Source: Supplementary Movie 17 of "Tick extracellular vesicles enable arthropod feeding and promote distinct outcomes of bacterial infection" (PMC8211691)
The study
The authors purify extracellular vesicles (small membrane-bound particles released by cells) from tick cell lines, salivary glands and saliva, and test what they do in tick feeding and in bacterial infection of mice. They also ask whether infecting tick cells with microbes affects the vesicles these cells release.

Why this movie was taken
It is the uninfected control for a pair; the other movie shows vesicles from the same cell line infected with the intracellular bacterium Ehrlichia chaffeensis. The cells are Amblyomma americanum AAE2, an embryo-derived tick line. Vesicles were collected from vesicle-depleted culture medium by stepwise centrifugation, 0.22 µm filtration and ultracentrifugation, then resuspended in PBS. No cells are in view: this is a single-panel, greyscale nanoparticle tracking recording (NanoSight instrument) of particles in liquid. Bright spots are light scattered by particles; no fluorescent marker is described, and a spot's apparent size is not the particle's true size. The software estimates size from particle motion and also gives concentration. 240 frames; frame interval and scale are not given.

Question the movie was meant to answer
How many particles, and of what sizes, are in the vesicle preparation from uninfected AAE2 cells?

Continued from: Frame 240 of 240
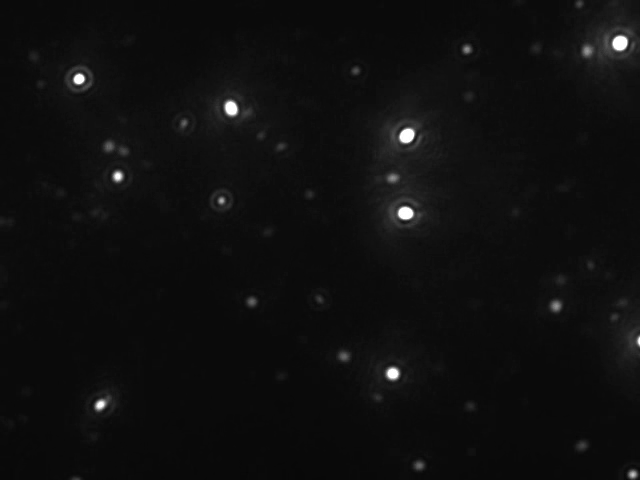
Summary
Animal cells release vesicles by fusing endosomes with the plasma membrane or by budding outward from it. Here, particles that are probably mostly vesicles from uninfected AAE2 tick cells are suspended in PBS, so water collisions and bulk flow move them. From frame 1, a few dozen separate particles are clearly detectable, most scattering faintly and a few intensely. A rightward and upward drift carries them at a nearly constant rate from start to finish, with irregular individual paths on top. In one frame diffusion moves a particle almost three times as far as the drift does, and the drift overtakes it only after about eight frames. That is why the shared motion is plain over longer stretches (149–168), while single particles briefly end against it (84, 181 and 198). Scattering rises and falls reversibly in individual particles (for example frames 36–38, 62–67 and 118–135) and independently between them, which fits movement in depth, uneven light or tumbling better than vesicles growing or shrinking. Several close pairs overlap and are resolved again, and no fusion or lasting aggregation is confirmed. Particles enter and leave throughout, so the preparation is sampled continually, and it still looks mostly dispersed at frame 240.

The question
The movie answers it partly. It shows that the preparation holds many dispersed, diffusing particles: about 40 are clear at any moment (32–54 across all frames), about twice that if the faintest are included, and five to nine on average are intense. After drift is removed, squared displacement grows almost in proportion to time, as diffusion requires. The intense particles diffuse about a quarter more slowly on average than the faint ones, so they are probably larger on average and sizes are mixed. The link is loose, however, and single particles change brightness within a few frames, so brightness cannot size them one by one. The movie cannot give concentration, because the observed volume and dilution are unknown, or sizes, because there is no scale or frame interval. Nor do the images prove that the particles are vesicles; scattering-mode tracking cannot tell them from protein aggregates (PMC11477862). The paired infected movie shows about two and a half times as many clear particles, but without dilution and camera settings that is not yet an infection effect.

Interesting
First, intense scatterers persist although the preparation passed a 0.22 µm filter. They could be large vesicles, or clumps formed during ultracentrifugation; I am unsure which. Electron microscopy, and tracking before and after ultracentrifugation or refiltration, would tell.

Second, intense scatterers vary in number without a steady rise: about seven on average in the first 24 frames, five around frames 73–96 and eight or nine in the last 24. Flow bringing in different particles explains this adequately; slow aggregation is not excluded, but no merger was confirmed. Longer recordings with flow stopped, replicate aliquots and aged samples would test it.

Third, some pairs remained unresolved. The left pair stayed close from about frame 179 to 213, with changing spacing and orientation and repeated overlap, before the companion was lost. The upper-right pair became one spot by frame 149, and a lower-left spot was two-lobed at frame 240. Chance encounters and overlap could produce all three. Real sticking might reflect vesicle surface proteins or co-pelleted protein. Two-colour labelled vesicles would show lasting co-motion, while detergent, protease and tick vesicle markers would separate vesicles from aggregates.

